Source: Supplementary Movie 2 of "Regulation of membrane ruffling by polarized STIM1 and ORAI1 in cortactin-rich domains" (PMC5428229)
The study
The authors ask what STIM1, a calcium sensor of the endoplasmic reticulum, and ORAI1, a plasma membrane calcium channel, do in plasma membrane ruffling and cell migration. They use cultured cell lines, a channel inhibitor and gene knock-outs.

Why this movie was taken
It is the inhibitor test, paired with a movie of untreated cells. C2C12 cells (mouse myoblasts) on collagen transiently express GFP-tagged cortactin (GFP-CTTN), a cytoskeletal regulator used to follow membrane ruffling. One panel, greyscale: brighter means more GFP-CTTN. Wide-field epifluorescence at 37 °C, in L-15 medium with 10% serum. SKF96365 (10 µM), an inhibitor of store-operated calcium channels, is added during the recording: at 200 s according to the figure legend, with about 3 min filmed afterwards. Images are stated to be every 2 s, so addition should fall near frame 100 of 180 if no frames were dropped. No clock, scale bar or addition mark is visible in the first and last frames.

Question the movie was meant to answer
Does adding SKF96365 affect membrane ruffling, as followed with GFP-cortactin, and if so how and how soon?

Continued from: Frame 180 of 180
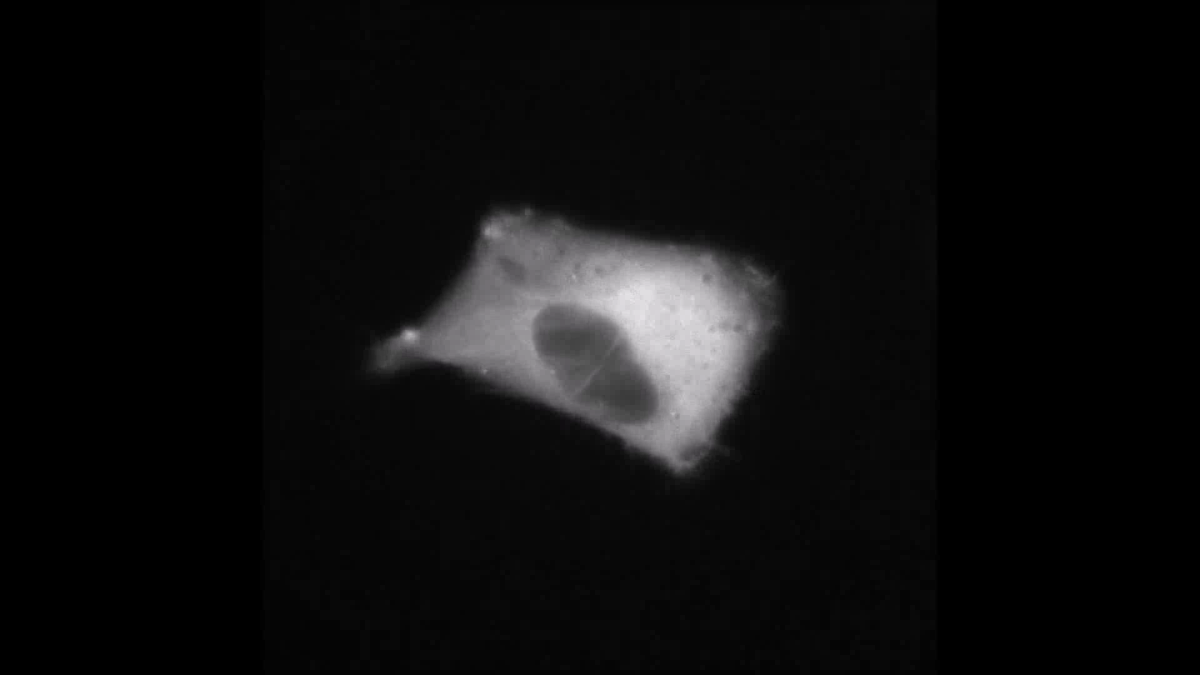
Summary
The myoblast builds ruffles when Arp2/3-branched actin pushes thin membrane sheets outward and poorly attached sheets fold back. GFP-CTTN marks the dense actin in these folds. Frame 1 shows a displaced, smaller, vacuole-rich outline and is probably out of sequence, so the baseline starts at frame 2.

From about 2 to 186 s, the broad front and a smaller flank patch rebuild scalloped, meshed and sinuous crests within tens of seconds, while the nucleus, tail and outline stay nearly still. The largest crests stand at about 130–170 s. At 186 s, in a single 2 s step with a focus change, several folds draw in together, and the front then makes new spiky ones.

The SKF96365 label appears at frame 105 (208 s). Folds become smoother and lower from about 230 s, a thin jagged crest returns by 290 s, and by 340–360 s only short, low folds remain. The cell outline also shrinks, by 3–4% around the time of addition and by about 9% more from the mark to the end. Reduced calcium entry weakening branched-actin assembly would fit, but calcium is not measured.

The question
The movie answers partly. After SKF96365, ruffling is damped and slowed but not abolished, starting roughly 20–35 s after the mark. The area of bright crest at the front falls to about a third of its pre-mark value by 240–260 s, recovers to somewhat over half, and ends below half. The front's change over 20 s, compared within similar focal planes, drops by about 40%. In the paper's untreated C2C12 cell (Movie 1), 20 s change also drifts down, but by only about 15–20%, and the outline stays within a few per cent. The scalloped and meshed crests of frames 28 and 62, and the long crest of frame 85, give way to small folds in frame 180. Crest contrast is lower after the drug at every focal plane compared, so focus is not the whole cause.

Against a clean answer, the cell drew in folds and began to shrink just before the mark, and a jagged crest persists in frames 140–148. Focus jumps and handling interfere; bleaching is not evident, since overall brightness does not decline steadily. The smaller ruffles could partly follow from contraction. With one cell, no vehicle control here and a drug that blocks several channels (PMC4908495), ORAI1 cannot be assigned. In macrophages, blocking calcium influx also stops ruffling and disassembles F-actin (cited in PMC7171199), so the direction is plausible.

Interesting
First, dark vesicles, some rimmed with cortactin, lie behind the front and near the flank, before and after the drug. Several come and go with focus. They could be macropinosomes from ruffles, linking calcium entry to fluid uptake. I am moderately sure they are compartments, but unsure of their origin, as no ruffle closes into one. Fluorescent dextran with confocal stacks would test this.

Second, the front and flank patch ruffle without the cell advancing, and the flank pauses and restarts on its own. Local Rac or calcium control, with adhesion limiting movement, is possible. The uncoupling is clear over six minutes; its cause is a guess. Rac and calcium sensors, with varied collagen density, would test it.

Third, the cell slowly draws in after the mark: front, flank and tail approach a nucleus that barely moves, and the creased nucleus becomes about 8% narrower, partly before the mark. Actomyosin contraction, or retraction once protrusion weakens, could do this. I am fairly sure of the shrinkage, less of its link to the drug. Vehicle addition, myosin inhibition and traction force imaging would test it.

